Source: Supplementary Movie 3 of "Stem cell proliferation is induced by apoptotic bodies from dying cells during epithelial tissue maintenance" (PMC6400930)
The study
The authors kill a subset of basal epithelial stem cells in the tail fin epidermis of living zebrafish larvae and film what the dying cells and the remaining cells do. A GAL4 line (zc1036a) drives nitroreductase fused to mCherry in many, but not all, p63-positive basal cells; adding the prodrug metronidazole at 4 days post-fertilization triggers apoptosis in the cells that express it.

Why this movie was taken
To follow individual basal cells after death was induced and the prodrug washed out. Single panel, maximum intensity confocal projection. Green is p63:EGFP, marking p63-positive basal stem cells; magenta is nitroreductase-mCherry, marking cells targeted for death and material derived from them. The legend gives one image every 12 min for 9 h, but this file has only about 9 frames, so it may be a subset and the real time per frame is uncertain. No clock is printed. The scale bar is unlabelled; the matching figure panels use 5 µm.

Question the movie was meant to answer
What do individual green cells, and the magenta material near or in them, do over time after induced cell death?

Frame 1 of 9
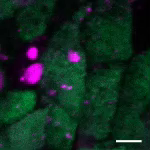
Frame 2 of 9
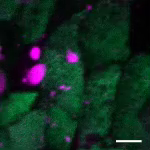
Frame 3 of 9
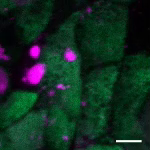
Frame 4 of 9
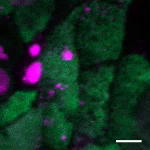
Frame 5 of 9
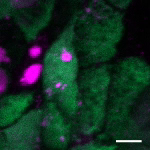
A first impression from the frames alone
Weak diffuse mCherry in living cells, including a second cell without a large body: possible sublethal nitroreductase expressers, one of which divides. Seen: the dividing cell and its daughters look paler and greyer than most EGFP cells, as a low diffuse second signal would make them. The basal cell below the very bright cell has a similar tone throughout yet carries no comparable bright body, so my earlier statement that other EGFP cells lack this tone was probably too strong. Inference: leakage from cargo explains the second cell poorly, while low-level mosaic expression of the enzyme fits both. If so, a cell partly hit by the prodrug survived and divided, and some of its specks could be its own material, such as aggregates or autophagic vesicles. The stimulus to divide could then be sublethal damage signalling instead of, or as well as, engulfment.

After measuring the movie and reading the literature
Dividing skin cell carries faint kill-enzyme label
In a zebrafish fin where labelled skin stem cells were killed, one surviving cell that divides and one resting neighbour show a faint even glow of the kill-enzyme's red tag, so they may be weakly targeted survivors rather than untargeted cells; whether the drug harmed them or prompted the division is untested.

Basal stem cells carrying nitroreductase-mCherry are meant to die here, while unlabelled neighbours engulf debris and divide. What decides whether two grey-looking living cells were ever targeted, a pre-drug image or a damage reporter, is not in this movie. The cause below is therefore inferred.

The faint label is real. In 2 of 8 measured EGFP cells, red is clearly raised: 18.5-26.5 in the lower-left cell and 16-30 in the dividing cell, against 4.5-9.5 in the brightest EGFP cell. Bleed-through would give the reverse order. Red steps at the cell borders, fills the silhouettes, and inside the dividing cell does not fall with distance from its bodies. Other cells are ambiguous: a small lower cell begins pink and fades, and a dim upper-left cell has a high red/green ratio with little red.

The likeliest source, about 65%, is weak transgene expression. The signal is present from frame 1 and its ratio to green hardly changes through mitosis. Far from bodies the daughters are similar, though the one with the large body is redder close to it and slightly redder overall in frame 9, so some leakage is possible. In Movie 2 one engulfer with a larger body gains no diffuse red, but that was filmed earlier. A cell at another depth is the other serious rival.

The paper's own figures support graded expression. Fig. 1c shows faint as well as saturated mCherry cells. In untreated larvae, Supplementary Fig. 3d shows dim and bright nitroreductase cells together, without caspase signal, and many hold bright internal puncta. Small specks in a weak expresser could thus be its own. The large body matches the reported apoptotic-body size and is most simply engulfed.

What is not supported is the last step, that sublethal damage made the cell divide. One division was seen in one field, perhaps two hours long by the figure stamps, and the second cell did not divide. Caspase-3 counts rise steeply with prodrug dose, so sub-threshold cells are plausible, but nobody links enzyme level to fate here.

The paper calls the dividing cells healthy and does not, in what I read, discuss surviving weak expressers. The method review already describes mosaic silencing and escape, and fly cells surviving caspase activation proliferate. What remains is a caveat for this line: mCherry inside a cell, diffuse or in small specks, is not by itself proof of engulfment.

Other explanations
(a) mCherry leaking from digested cargo, about 17%. For: the dividing cell holds bodies, and red is higher near the large body in one daughter; the grey cell's specks might be remnants. Against: steady R/G; similar red far from bodies in both daughters, though a shared pre-division cytosol would give that too; Movie 2's engulfer, with a larger body, has red 28.4-30.4 at 14 px or more in frames 9-25 against 30.8-35.1 in cargo-free pixels at G 90-110. Frame 34 rises to about 32 (baseline 31.4). Movie 2 covers 4-12 h post-treatment, so late leakage stays open.
(b) Another mCherry cell above or below, summed by projection, about 12%. For: it is a projection; the bottom-centre patch may be this. Against: red and green borders coincide and change together through rounding and cleavage.
(c) EGFP bleed-through, under 3%: the brightest cell has the least red.
(d) Glare as main cause, under 3%: flat in-cell profile.
(e) Autofluorescence, about 3-5%: no spectral data.

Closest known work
Nearest opened: PMC13241088 (passages), NTR/prodrug review: Gal4/UAS mosaic silencing, and stressed cells may lower NTR and escape ablation. Same mechanism in general; left as new is one candidate weak expresser dividing in fin epidermis, in the movie used to show engulfer division.
PMC7664998 (opened, passages): Drosophila wing-disc cells that survive executioner caspase activation proliferate and contribute to regeneration. Same idea, proven by a lineage reporter; different organism and injury, and past caspase activity is not shown here.
PMC13474575 (opened, passages): titrated prodrug, NTR acting through DNA damage; no division of survivors in passages read.
PMC6400930 (opened): the source; division after engulfment.
PMC11882144: abstract only, non-apoptotic caspase activity in fly-disc regeneration.
Searches for dividing weak NTR expressers in zebrafish skin found none; the index is partial.

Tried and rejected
Bleed-through. Glare (the looser frame-5 box in a check disagreed and was replaced by in-cell masks). Rising leakage during the clip (no rise in R/G), but leakage before frame 1 not excluded. Leakage as a general result of engulfment (1 engulfer, Movie 2). R/G alone as a marker of expressers, because the dim upper-left cell also has a high ratio. My earlier view that specks are most simply debris, weakened by untreated cells with puncta. Pixel correlation too noisy; codec blocks mainly in frame 1.

